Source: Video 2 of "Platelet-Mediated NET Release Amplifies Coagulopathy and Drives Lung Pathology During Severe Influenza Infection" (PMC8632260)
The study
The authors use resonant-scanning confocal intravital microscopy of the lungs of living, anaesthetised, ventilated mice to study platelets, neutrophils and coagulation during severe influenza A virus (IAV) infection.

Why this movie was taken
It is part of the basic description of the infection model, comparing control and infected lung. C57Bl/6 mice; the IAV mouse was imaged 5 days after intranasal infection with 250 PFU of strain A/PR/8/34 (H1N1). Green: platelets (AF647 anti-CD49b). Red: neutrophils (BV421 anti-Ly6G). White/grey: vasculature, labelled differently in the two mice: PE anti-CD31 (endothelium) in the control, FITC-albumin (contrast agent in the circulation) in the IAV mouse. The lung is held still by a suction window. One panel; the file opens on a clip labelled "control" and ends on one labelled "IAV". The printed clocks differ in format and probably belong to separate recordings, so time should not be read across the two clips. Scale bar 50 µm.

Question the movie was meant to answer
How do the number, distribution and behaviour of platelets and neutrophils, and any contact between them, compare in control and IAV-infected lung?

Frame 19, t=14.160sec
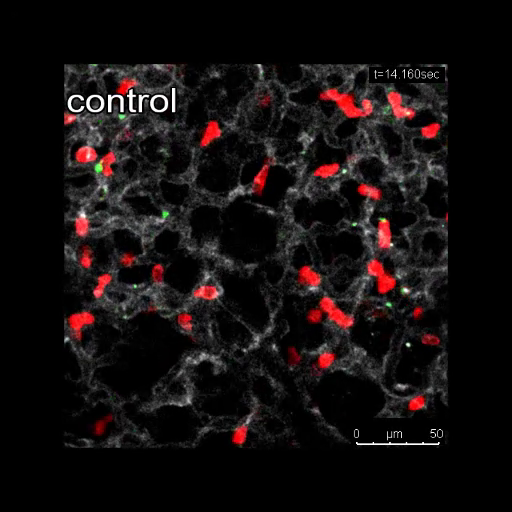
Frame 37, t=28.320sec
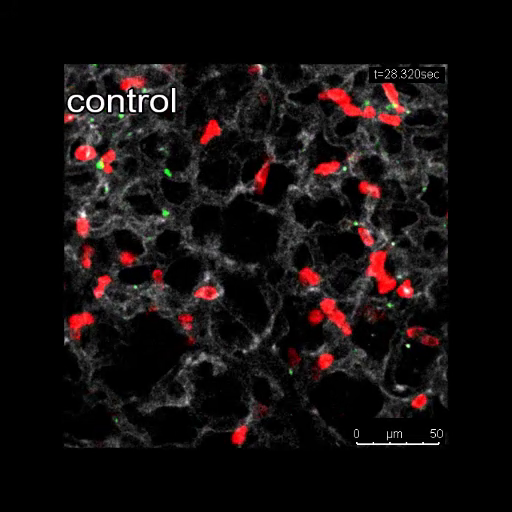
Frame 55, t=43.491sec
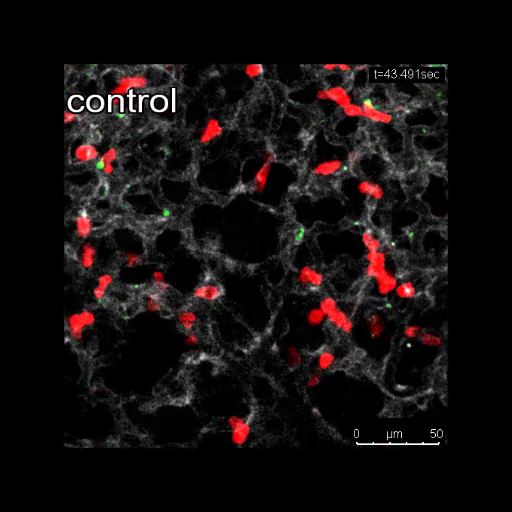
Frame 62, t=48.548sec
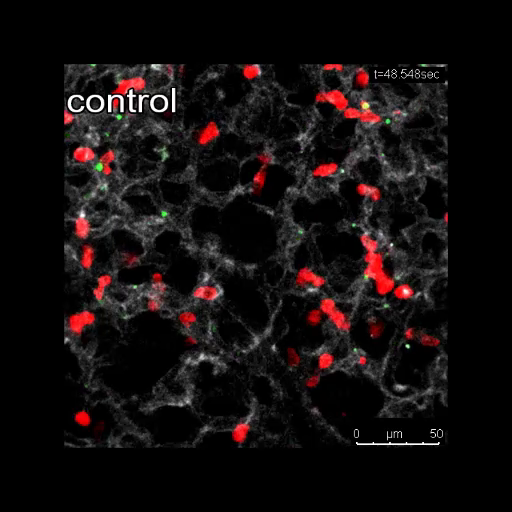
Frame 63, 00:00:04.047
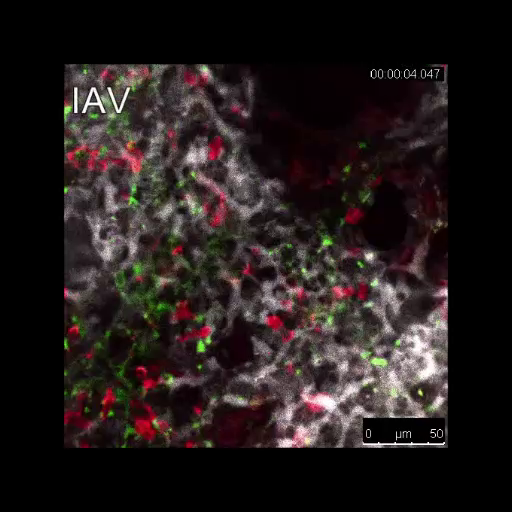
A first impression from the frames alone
A fixed platelet-sized spot marks a capillary site that loses one neutrophil and then holds another. Seen: a neutrophil lies over a bright spot, is gone by about 14 s while the spot stays, and from about 21 s a neutrophil covers the same spot again until the clip ends. The spot also carries the vascular-channel signal. Known: platelets carry CD31 as well as CD49b, so one adherent platelet could give both signals. Inference: an adherent platelet or sticky endothelial patch may act as a reusable docking point in healthy lung. A narrow segment, or an autofluorescent particle lying at one, explains it equally well.

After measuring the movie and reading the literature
Second neutrophil fills a vacated lung capillary site
In one uninfected mouse lung, one white blood cell left a capillary position marked by a bright fixed spot and about seven seconds later another stopped there, but this was seen once, the spot looks like blood-vessel stain rather than a platelet, and whether the spot holds the cells is untested.

What cannot be tested here comes first: nothing in these movies measures capillary width, separates the raw channels, or shows enough refills to compare sites. The cause of the stop is therefore untested, and the event is one site, once, in one control clip.

What is seen is clear. In uninfected lung a neutrophil rests over a small bright spot from the first image. At about 13 s it stretches, leaves, and settles near another neutrophil, where two cells stay to the end. The spot is bare in seven successive images. At 21 s a neutrophil is on it again and stays for the remaining 28 images. The spot remains sharp and moves with the tissue, so focus loss does not explain the gap. That the second cell is a different one is likely but inferred, since images are one second apart.

The spot is probably not a platelet. Its centre lacks green excess in the last five of seven bare images, whereas four real green spots in the clip keep it. Against this, green lies beside it in the first two bare images, and a small green excess exists when it is covered, possibly a colour-compression fringe. Dense CD31-stained wall is simplest; an autofluorescent or clumped particle is possible, because unlabelled lung shows dots in that channel.

Does the spot hold neutrophils? Of 34 bright vascular spots, 18% are ever occupied, against 19% of vascular pixels (p = 0.64), a weak test in one clip. Two results lean the other way. The two brightest spots are both occupied, and of seven large vacated sites only the marked one refilled. Also, a neutrophil briefly covered another fixed green dot and moved off. None of these can decide with one refill.

The other movies lack a vascular channel. Video 1 control shows no refill against eight vacated sites. An infected clip has one neutrophil-sized refill among shifting platelets; PAR4 hits displayed are mostly dimming of the same cells; 21 hits in infected Video 1 were not verified.

The source figures viewed (Figures 1 and 2, Supplemental Figures 1 and 4) and text read count and classify neutrophils, without re-occupied sites; Figures 3-5 and the remaining supplemental panels were not viewed. Repeated stopping in capillaries as narrow as the cell is established, and one segment holding two cells in turn is expected from it. The event is real; the platelet label and the docking role are not supported.

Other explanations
For what holds the cells:
(1) Sticky CD31-bright patch as a docking point: about 12%. For: same spot, two cells, second held at least 27 s; two brightest spots both occupied; 1 of 7 large vacated sites refilled, and it is the marked one. Against: no enrichment over 34 spots; no adhesion assay.
(2) Adherent platelet as the docking point: about 5%. For: platelet-sized; green beside the spot in 2 of 7 empty images; platelets carry CD31 (established knowledge); a neutrophil also sat for a few seconds over another fixed green dot at about (354,224) from about 22 s and then moved off it. Against: no green excess in the last 5 of 7 empty images; fixed green spots at (134,287) and (407,345) are never occupied, while (344,170) is only touched at its edge.
(3) Particle lodged in a capillary and obstructing it: about 5%. For: compact and bright; dots exist in the CD31 channel before labelling. A white overlay equalises red, green and blue, so a signal shared by channels cannot be excluded. Against: a neutrophil passes it.
(4) Focus loss or same cell returning: about 3%. Against: spot stays sharp; first cell followed to a new position.

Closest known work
Nearest opened: PMC13419584 (passages), which states that neutrophils repeatedly stop, elongate and resume movement through pulmonary capillary segments, many similar to or smaller than the cell. Same: stop-and-go. Different: the passages seen do not describe successive cells at one site. Left as new: only one example of a site emptied and refilled within about 7 s, with a bright vascular-channel spot at it.
PMC12126238 (opened, passages): steady-state lung imaging, capillaries under 5 um, deformation to squeeze through; no re-occupied site in the passages seen.
PMC8089477 (abstract only): marginated lung neutrophils slow and cluster after bacterial challenge.
PMC8632260 (source, opened): no re-occupancy reported in what was read.
Older video-microscopy studies of capillary sequestration were not retrieved by search, so absence from print is not established.

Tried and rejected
Loose refill detector: 33 clusters, those displayed mostly flicker or shape change of the same cell. Strict test: 7 sites, this one 80 px, the other 6 of 8-17 px; not all 6 were displayed, so small true refills are not excluded. One of them, at (99,428), is a faint deep cell with no bright spot that goes and returns during tissue movement: refill or focus, undecided. On unregistered images with repeats included, the control clip gave 4 refill clusters of at least 30 px, so 'only refill' depends on registration and removal of repeats.
PAR4 hits: first run failed on a clip boundary (2 images kept); rerun corrected.
Neutrophil bleed-through as the source of the white: rejected as main cause, since the spot persists bare; but same-pixel vascular signal averages 58 covered versus 48 bare, so a small contribution exists.
Not run: re-occupancy at diameter-matched sites, dwell-time comparison, colour-fringe calibration.

